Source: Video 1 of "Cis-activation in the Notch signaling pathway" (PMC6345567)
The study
The authors engineer cultured cells to carry Notch receptors and ligands, control cell density and ligand level, and measure Notch reporter activity in single cells to ask how ligand and receptor made by the same cell interact.

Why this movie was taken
It follows engineered CHO-K1 cells (line N1D1 + Rfng) kept apart from each other by mixing about 1% of them with excess wild-type CHO-K1 cells, which are non-fluorescent and not visible. The engineered cells carry a Notch1 extracellular domain-Gal4 receptor, the ligand Dll1 inducible by 4-epiTc (80 ng/ml according to the text) and Radical Fringe. A Notch inhibitor, DAPT, was washed out before plating. Seven columns, apparently one example each. Top row, blue: constitutive nuclear H2B-Cerulean, marking engineered cells. Bottom row, green: nuclear H2B-Citrine, the reporter made when the receptor releases Gal4. Intensity scales are the same for all frames and cells. Widefield fluorescence, 20x, one frame per 30 min; printed clock 0 to 24 h. No scale bar given.

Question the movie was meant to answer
What does the Notch reporter do over time in engineered cells isolated from one another, and how does it compare between cells?

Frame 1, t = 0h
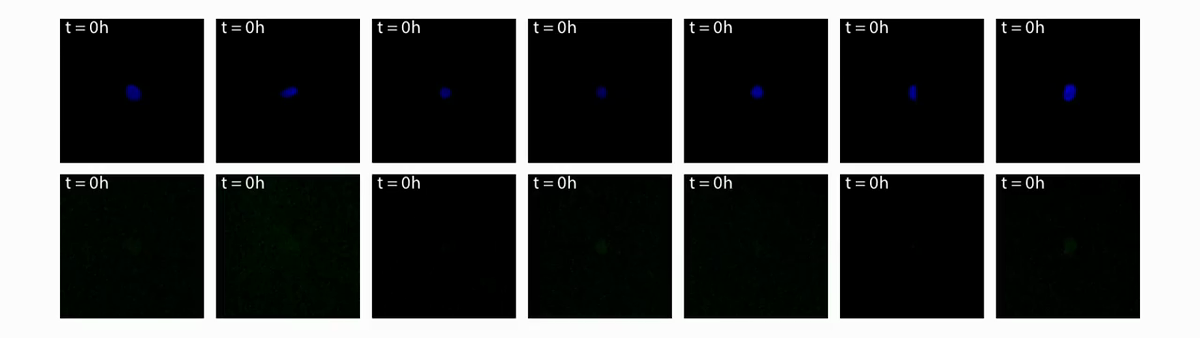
Each field holds one engineered CHO-K1 cell, seen only by its H2B-Cerulean nucleus; the wild-type cells expected to surround it are invisible. The cell makes both halves of a signalling pair, the ligand Dll1 and a receptor with the Notch1 extracellular domain, while Radical Fringe adds sugars to that domain that alter how it responds to ligand. Normally, Dll1 on a neighbour pulls on Notch, exposing it to ADAM protease and then γ-secretase. Here that last cut frees Gal4, which enters the nucleus and switches on H2B-Citrine. DAPT blocks γ-secretase, so its washout lets signalling begin. Ligand in the same cell is classically known to inhibit Notch; with no engineered neighbour, a rising reporter would instead suggest that a cell's own Dll1 can activate its receptor, though ligand-independent cleavage would need a separate control.

The pathway is essentially silent now. Cerulean marks one nucleus per field, at differing levels, but Citrine is near background, with faint nuclear signal clearest in the fourth and seventh cells. The fourth is among the dimmest in Cerulean, so bleed-through is an unlikely explanation; this is probably stable H2B-Citrine left from earlier signalling, or slight leakage through the DAPT block.

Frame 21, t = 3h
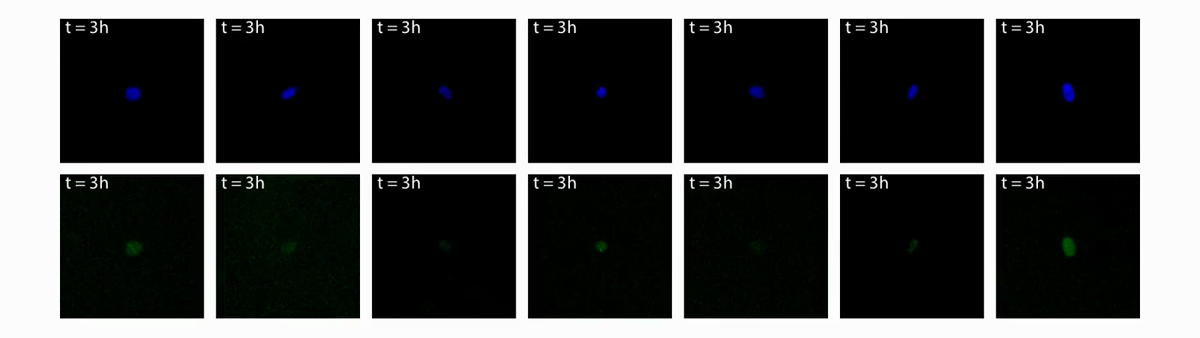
The isolated cells are now cleaving their receptors and releasing Gal4. Nuclear Citrine rises gradually in all seven, although no second Cerulean nucleus appears in any field to supply ligand. The seventh cell is already climbing by 1 h and is clearly brightest at 3 h. The fourth and first follow, while the second, third and sixth are faint and the fifth is barely above background. Cerulean shows no matching sustained rise, so bleed-through or a general increase in protein expression is unlikely.

With γ-secretase freed, each cell probably goes from receptor cleavage to transcription, translation and Citrine maturation. H2B-Citrine is probably long-lived in chromatin, so its rate of increase reports Notch activity better than its brightness. The early rise need not mean a short delay, because washout came before plating. Differences in receptor, Dll1 or recovery from DAPT could explain the spread. Dll1 activating Notch in the same cell fits, but ligand-independent cleavage remains possible.

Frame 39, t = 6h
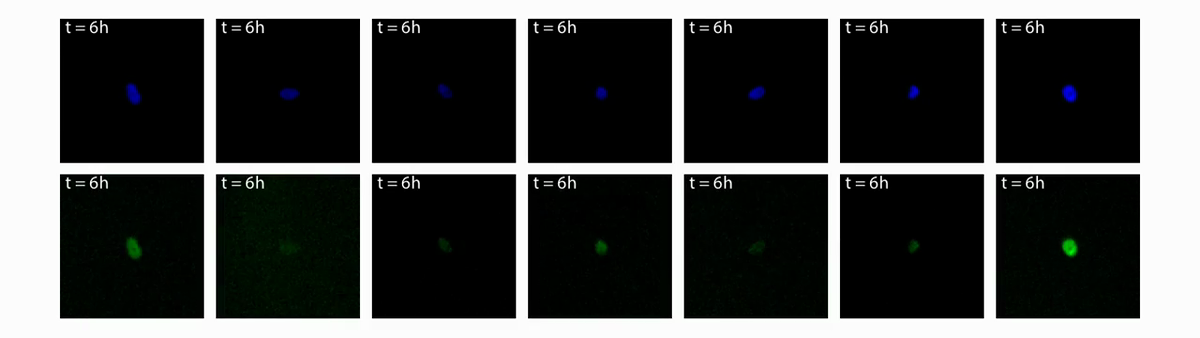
The isolated cells keep cleaving Notch, but at very different rates. The seventh accumulates H2B-Citrine steadily and is now far ahead. The first also climbs, mostly after 5 h, while its Cerulean is no brighter than at 3 h, so Notch-driven transcription explains its rise better than general expression. The third, fourth, fifth and sixth remain dim, yet each roughly doubles its small nuclear total while Cerulean changes much less, so they too are signalling. The second lags most: its nucleus creeps up only slightly above a haze that has also grown.

The seventh cell's last jump needs care. Its nucleus becomes rounder and more compact, with Cerulean staying bright, so concentrated chromatin may add to the Citrine peak. Its earlier climb came without such compaction, and its summed Citrine rises at a steady pace through this step.

Cerulean does not predict the ranking: the sixth cell is bright in Cerulean but weak in Citrine. Differences in receptor or Dll1 level, or in their balance, are probable causes, but neither protein is measured here.

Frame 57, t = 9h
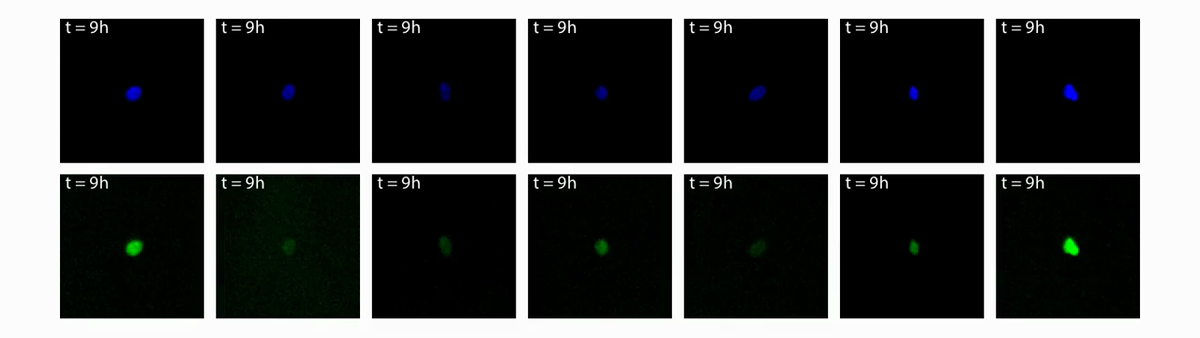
Notch signalling continues without a visible engineered neighbour, and every cell adds reporter, at different rates. The first cell accumulates H2B-Citrine steadily from 6 to 9 h. Its nucleus rounds up only near the end, with Cerulean brightening too, so compaction probably inflates the last step's brightness but not the earlier climb. The sixth and third nearly double their nuclear Citrine. The fourth gains about half again with little change in Cerulean, the fifth gains from a very low base, and the second becomes just discernible. Continued receptor cleavage replenishing nuclear Gal4 probably sustains the rises, with stable H2B-Citrine adding up.

The seventh cell stays brightest and keeps accumulating Citrine at a nearly constant rate until about 8 h. Its chromatin then becomes compact and bright, which drives the display toward saturation and hides its rate, and is briefly two-lobed in both markers around 9 h before ending as one angular mass. This could be mitosis with overlapping daughters, but separation is not shown. Daughters would matter: each could present Dll1 to the other. The compaction at 6 h was probably not premitotic, since an intact nucleus persisted afterwards.

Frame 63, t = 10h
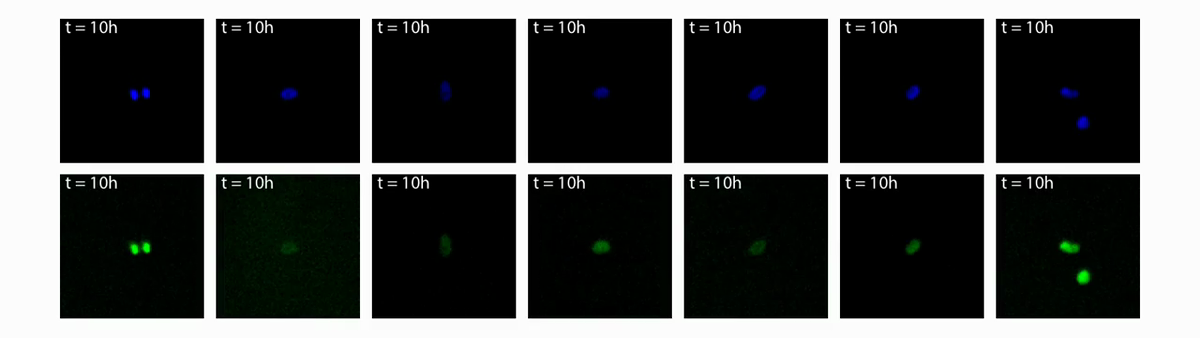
The first and seventh cells divide, passing the H2B-Citrine they have accumulated to their daughters. The seventh cell's chromatin resolves into two nuclei, confirming that the compact mass around 9 h was mitotic. Both daughters keep strong Citrine, while their Cerulean dims, as expected when labelled chromatin is halved and decondenses. The first cell goes from one intact nucleus to two small, bright masses within a single frame interval, probably late anaphase or telophase; condensed chromatin concentrates both markers, so this brightness is not a burst of Notch activity. Signalling is now better judged from total Citrine summed over sisters.

Division also ends strict isolation, since sisters can exchange Dll1 signals. The seventh cell's daughters quickly move a few nuclear widths apart, which may limit contact, although their membranes are invisible. Both parents' earlier Citrine rises preceded any sister, so they remain evidence for signalling without an engineered neighbour. The other five cells stay undivided: the fourth, fifth and sixth add a little Citrine, most clearly the fifth, and the second and third hardly change.

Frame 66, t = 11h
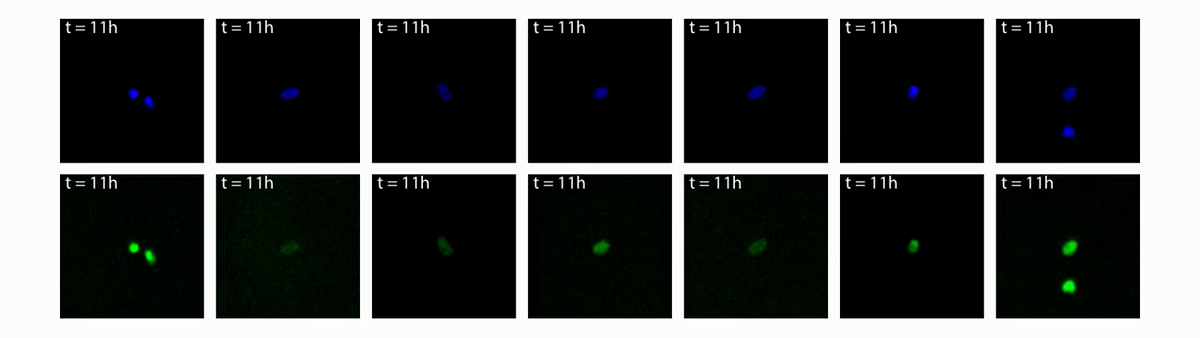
The first cell's daughters are leaving mitosis and separating, while Notch output shows no clear new burst. Their H2B-marked nuclei are about half as far apart again as at 10 h, and one is now elongated. Both stay small and bright in Citrine and Cerulean, so their chromatin is probably still partly condensed and inherited reporter accounts for much of the brightness. They remain within about two nuclear widths, close enough that the sisters could touch and exchange Dll1 signals, though their membranes are invisible.

The seventh cell's daughters move a little further apart. The bent nucleus becomes a smooth oval, consistent with nuclear re-expansion after mitosis, and the pair's summed Citrine edges up, though clipping in the brighter daughter makes the gain hard to size.

The sixth cell's nucleus rounds up and brightens in both markers to a similar degree while its area shrinks by more than a quarter. This suggests compaction, perhaps before division, rather than a sudden increase in receptor cleavage. The second and third cells hold nearly steady, while the fourth and fifth continue their slow gains.

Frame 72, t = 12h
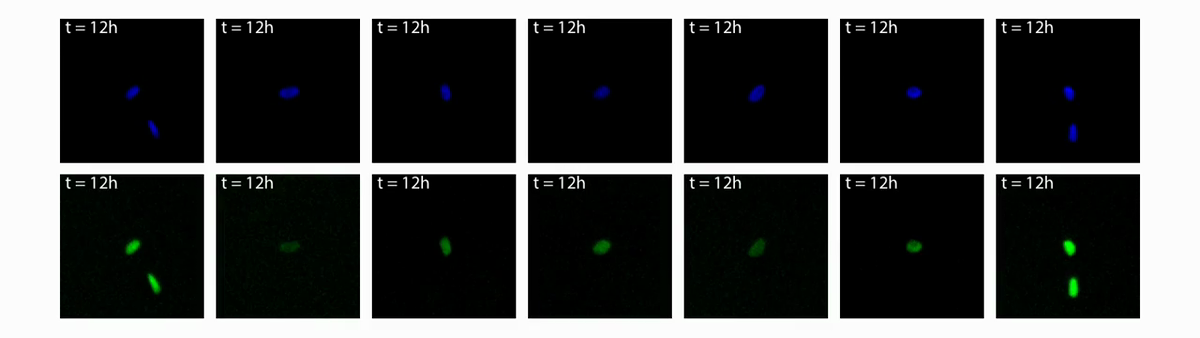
The first cell's daughters re-enter interphase and migrate apart, and they keep adding H2B-Citrine. Their separation roughly doubles in the first half hour, then slows, while their compact nuclei lengthen and Cerulean dims. Chromatin decondensation and cell spreading would explain the dimming. Summed over the pair, Cerulean stays level while Citrine rises by about a fifth. Clipping in the condensed nuclei may exaggerate the early part, but the rise continues once they have opened, at about the parent's pace. That fits continuing receptor cleavage, with no need for an added sister signal. The daughters' greater distance makes direct contact less likely, though thin protrusions would be invisible.

The seventh cell's daughters both acquire elongated nuclei, probably as the cells spread and polarise; they remain close to their earlier separation and strongly Citrine-positive.

The sixth cell's nucleus reopens into a wider oval and both markers fall in brightness, so its rounding at 11 h was probably a transient shape change rather than the start of division. The third nucleus brightens in both markers, but Citrine rises proportionally much more than Cerulean, so new reporter probably contributes. The fifth gains modestly; the second and fourth add little.

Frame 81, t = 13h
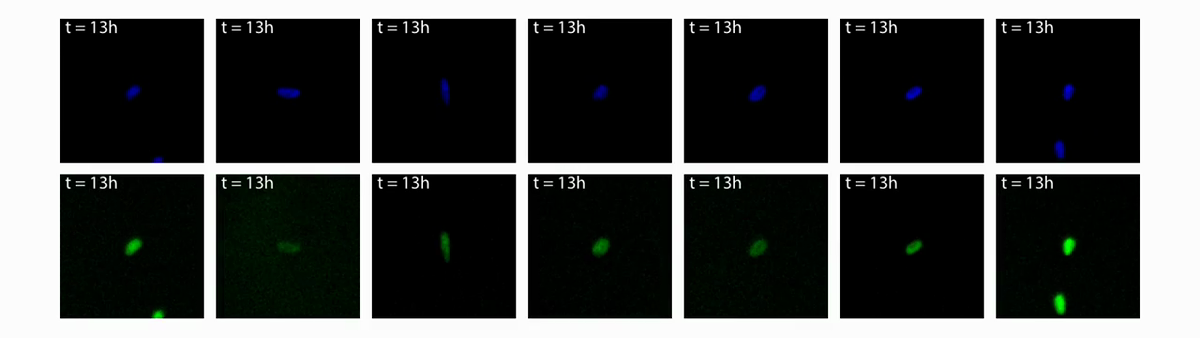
The daughters of the first cell keep moving apart, returning each toward isolation from engineered neighbours. Their nuclei end up about two-thirds farther apart than at 12 h, with most of the movement early, and one is now leaving the field. Because one nucleus in each field stays central, probably through tracking, this shows relative motion, not which sister migrates. The remaining daughter's Citrine looks slightly dimmer only because its nucleus spreads: its total rises by about a tenth while Cerulean slips. That fits continuing reporter synthesis, without a post-division burst. Its sister's reporter can no longer be fully included in a total.

The seventh cell's daughters shift and reorient before separating further late in the interval, and both are partly saturated.

The third nucleus first broadens and dims in both markers, then lengthens and narrows, so shape changes drive its swings in brightness; its total Citrine still ends higher with Cerulean level. The sixth does much the same, rounding briefly before elongating, and also gains. The fifth gains most, adding about a third to its Citrine with Cerulean almost unchanged, and the fourth adds about a fifth. Receptor cleavage therefore continues in these isolated, undivided cells, at modest rates; the second gains least.

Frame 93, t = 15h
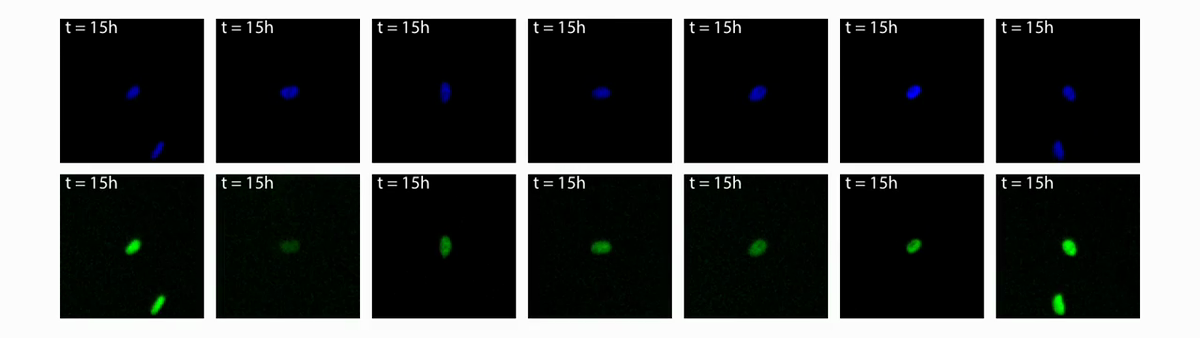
The fifth cell now shows the clearest Notch output among the undivided cells: its nuclear Citrine rises by nearly half while Cerulean rises by only about a sixth, with no sister present. The third, fourth and sixth also gain Citrine, but their Cerulean totals grow by a similar or larger fraction. Their nuclei do not shrink, so compaction is unlikely; growth and H2B production before division would raise both markers, and continuing receptor cleavage is still needed to supply Citrine. The second brightens slightly in both.

The first cell's daughters stop dispersing and come back slightly toward each other, so the separation seen at 13 h did not keep growing. The sister nearly leaves the field early in the interval, then returns fully as a slender nucleus, as expected of a polarised, migrating cell. The nuclei remain several widths apart, so contact is unproven. The tracked daughter's total Citrine rises by about a quarter, twice the fraction by which Cerulean rises, even after a passing elongation reverses. That favours renewed reporter synthesis from continuing receptor cleavage, whether driven by its own Dll1, its sister's, or neither. The seventh cell's daughters remain bright and partly saturated.

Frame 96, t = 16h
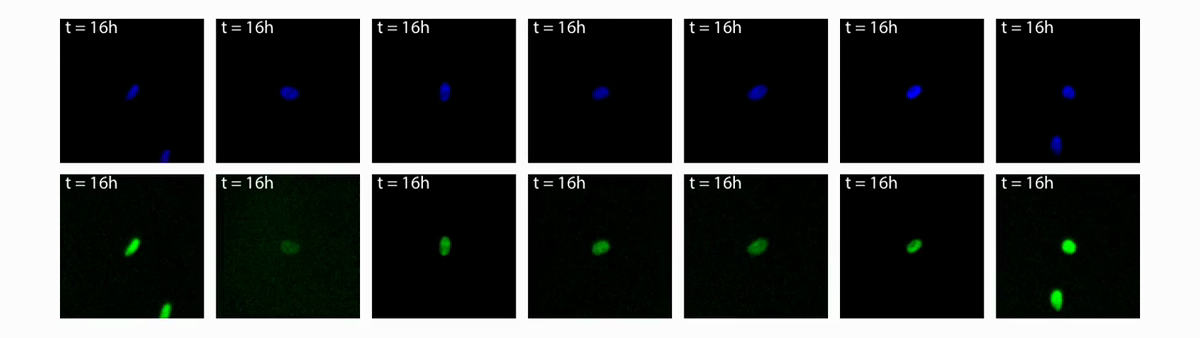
Notch output changes little over this single frame interval: stable H2B-Citrine holds each cell near its established level, and any added receptor cleavage is too small to stand out in half an hour. The second cell shows this best, because the haze across its field rises again while its nucleus gains little over it, so that brightening is background rather than reporter. The third to sixth nuclei turn or lengthen slightly, with increments of a few percent at most.

The first cell's daughters drift apart again, and the sister is now partly out of the field. Their approach at 15 h therefore looks like back-and-forth wandering rather than lasting reunion, giving little reason to credit sister-to-sister Dll1 for sustained signalling. The tracked daughter's nucleus elongates, probably as the cell stretches during migration.

The seventh cell's daughters move slightly closer, still well separated. One nucleus becomes rounder without marked Cerulean brightening, which favours a shape change over mitotic condensation; partial saturation of Citrine still obscures its synthesis rate.

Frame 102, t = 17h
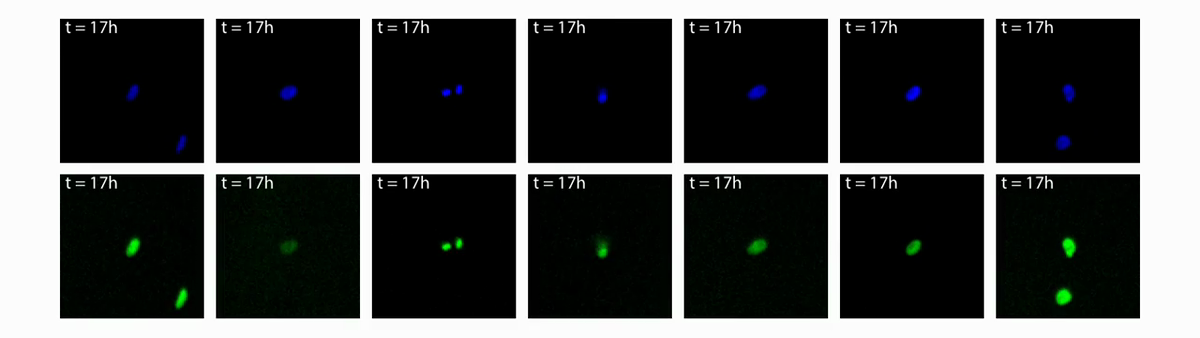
The third cell divides, handing its accumulated H2B-Citrine to two daughters. Its nucleus first contracts and brightens in both markers, then resolves into two small, compact masses side by side, as in late anaphase or telophase. Because Cerulean brightens alongside Citrine, chromatin condensation explains the flare better than a burst of receptor cleavage. The reporter it built up earlier preceded any sister, so it still counts as signalling without an engineered neighbour; from now on, the daughters may exchange Dll1 signals.

The fourth cell probably enters mitosis too. Its chromatin compacts and brightens in both markers, then becomes one bright mass with a fainter, blurred extension. A tilted spindle carrying one chromosome set out of focus would fit, and both markers' totals dip together as expected from lost focus, but two daughters are not yet resolved.

The first cell's sister moves fully back into the field, still well away from its partner. The fifth, still undivided, adds about 15% more Citrine, outpacing its Cerulean. The second's haze falls while its nucleus brightens slightly, so this gain is not background. The sixth gains little.

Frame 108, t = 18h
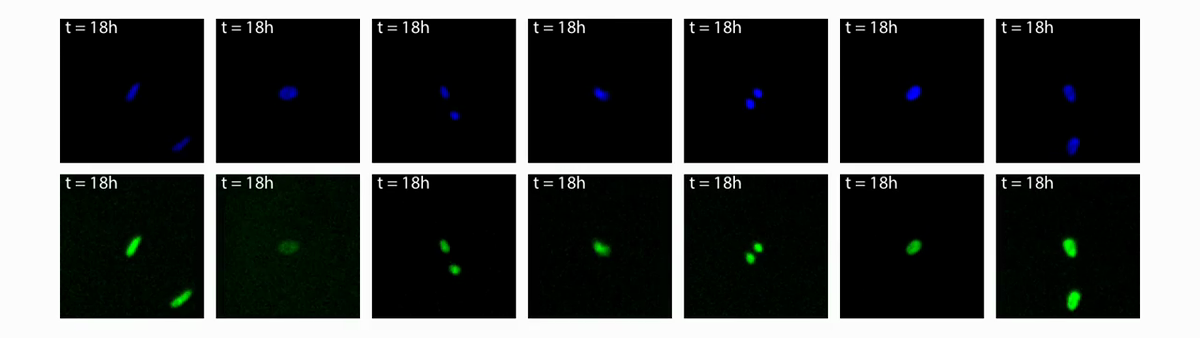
The fifth cell now divides, splitting its H2B-Citrine between two daughters. Its nucleus first contracts and brightens in both markers, then resolves into two compact masses almost touching, as in late anaphase or telophase. Condensed chromatin explains this flare better than new receptor cleavage. Although it started as one of the dimmest, the fifth had built up at least as much nuclear Citrine as the third or fourth by the time each entered mitosis, with no visible sister, so it indicates sustained, late-accelerating signalling in an isolated cell.

The third cell's daughters leave mitosis and separate to about twice their 17 h spacing, mostly early. Both markers fall in brightness together, as expected from chromatin decondensation, with no sign of a sister-driven Notch burst, though they remain close enough for possible contact.

The fourth cell's chromatin turns and lengthens but remains one bright mass with a fainter extension. Overlapping daughters at different heights are possible, but its division remains unconfirmed. The second and sixth cells show only small Citrine gains, and the first and seventh cells' daughters mainly reshape, keeping strong inherited reporter.

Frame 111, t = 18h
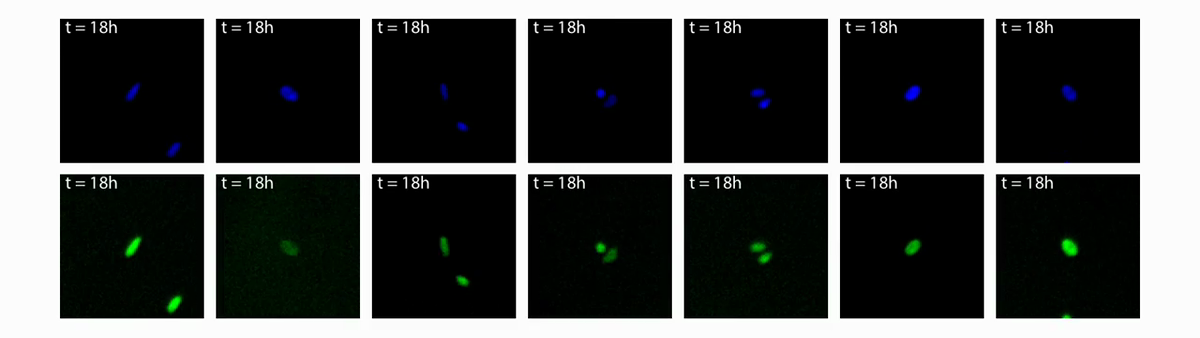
The fourth cell has divided: the bright mass with a faint extension now resolves into two adjacent nuclei in both markers, confirming the mitosis suspected at 17 h. One daughter is small and bright, the other broader and dimmer, especially in Cerulean. Different focal height or timing of chromatin decondensation probably explains this better than unequal Notch output, because both markers differ in the same direction.

The fifth cell's daughters begin to leave mitosis. Their nuclei broaden and dim in both markers while staying nearly side by side, so the 18 h flare was condensation, as thought. The two sister pairs are now close enough for Dll1 exchange, but no Citrine surge accompanies this.

The third cell's daughters move about half as far apart again. The seventh cell's sister moves almost out of the field, leaving its partner more isolated but ending any complete count of the pair's reporter. The first, second and sixth cells show no clear Citrine gain.

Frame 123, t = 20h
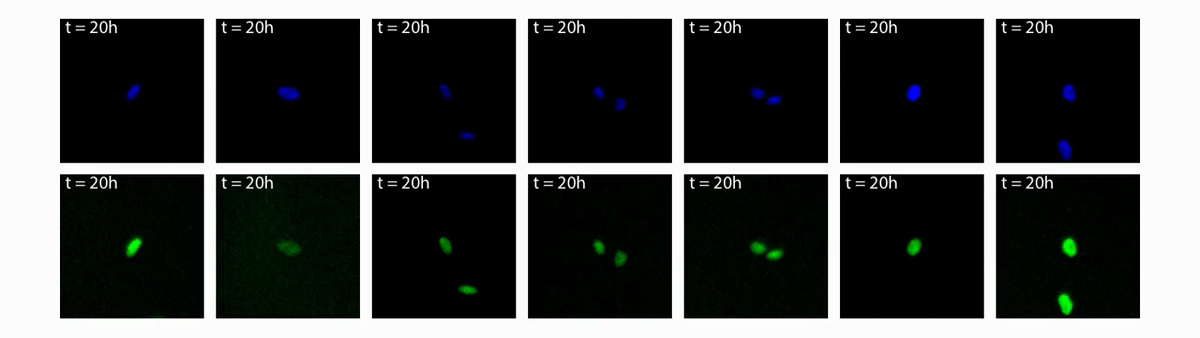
The newly divided cells finish returning to interphase, and reporter keeps accumulating without a sudden post-division surge. The fourth cell's daughters separate quickly to about twice their 18 h spacing, then stay near it. Their unequal brightness largely evens out as the compact nucleus dims in both markers, supporting a difference in decondensation or focus rather than in Notch output.

The fifth cell's daughters remain close together. Their nuclei enlarge as chromatin decondenses, so Citrine brightness dips before recovering, but the pair's total rises by nearly a quarter while total Cerulean is level. That indicates new reporter synthesis. Its pace is only slightly faster than the parent's before division, so same-cell activation carried on by both daughters could account for it; some help from Dll1 on the adjacent sister is possible but not required.

The third cell's daughters wander slightly apart and gain more Citrine than Cerulean. The undivided second also gains, by over a quarter against a tenth in Cerulean, while the sixth rises in both markers alike. The seventh cell's sister hovers at the edge, then comes fully back within the last half hour, so the isolation noted at 18 h was temporary. The first cell's sister leaves.

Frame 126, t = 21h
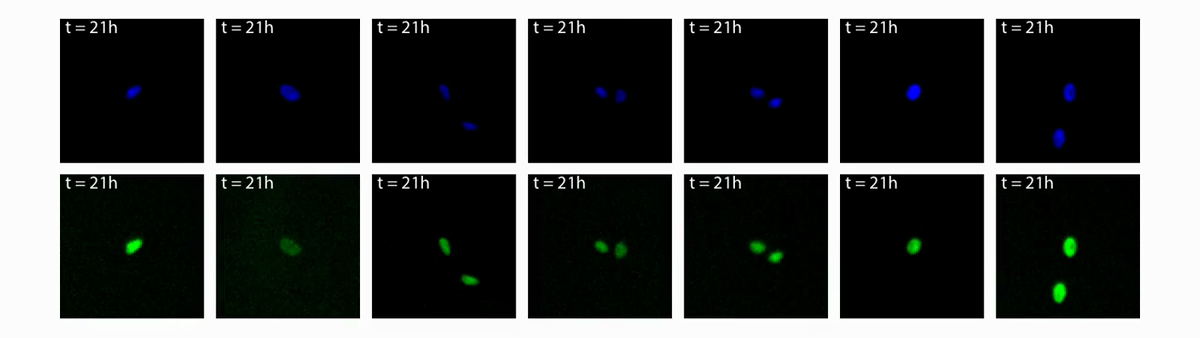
The engineered sisters keep migrating without a clear new Notch response. The seventh cell's pair moves closer by roughly a fifth, and their nuclei become similarly aligned ovals. The third and fourth cells' daughters also draw together modestly, partly reversing their earlier dispersal. No Citrine surge accompanies these approaches. That gives no support for a rapid boost from sister Dll1, but it does not exclude one: contact is invisible, reporter production lags receptor cleavage, and the seventh pair is partly saturated.

The fifth cell's daughters stay close. One becomes rounder and brighter in both markers, mostly from its change of shape, while the pair's total Citrine edges up only a little in this half hour, in line with its earlier slow climb.

The first, second and sixth cells mainly turn or reshape their nuclei, with no convincing reporter gain in so short a time. The sixth has still not divided, and neither has the second, whose weak output contrasts with the first cell's strong signal. Persistent H2B-Citrine probably preserves these differences even where current receptor cleavage is low.

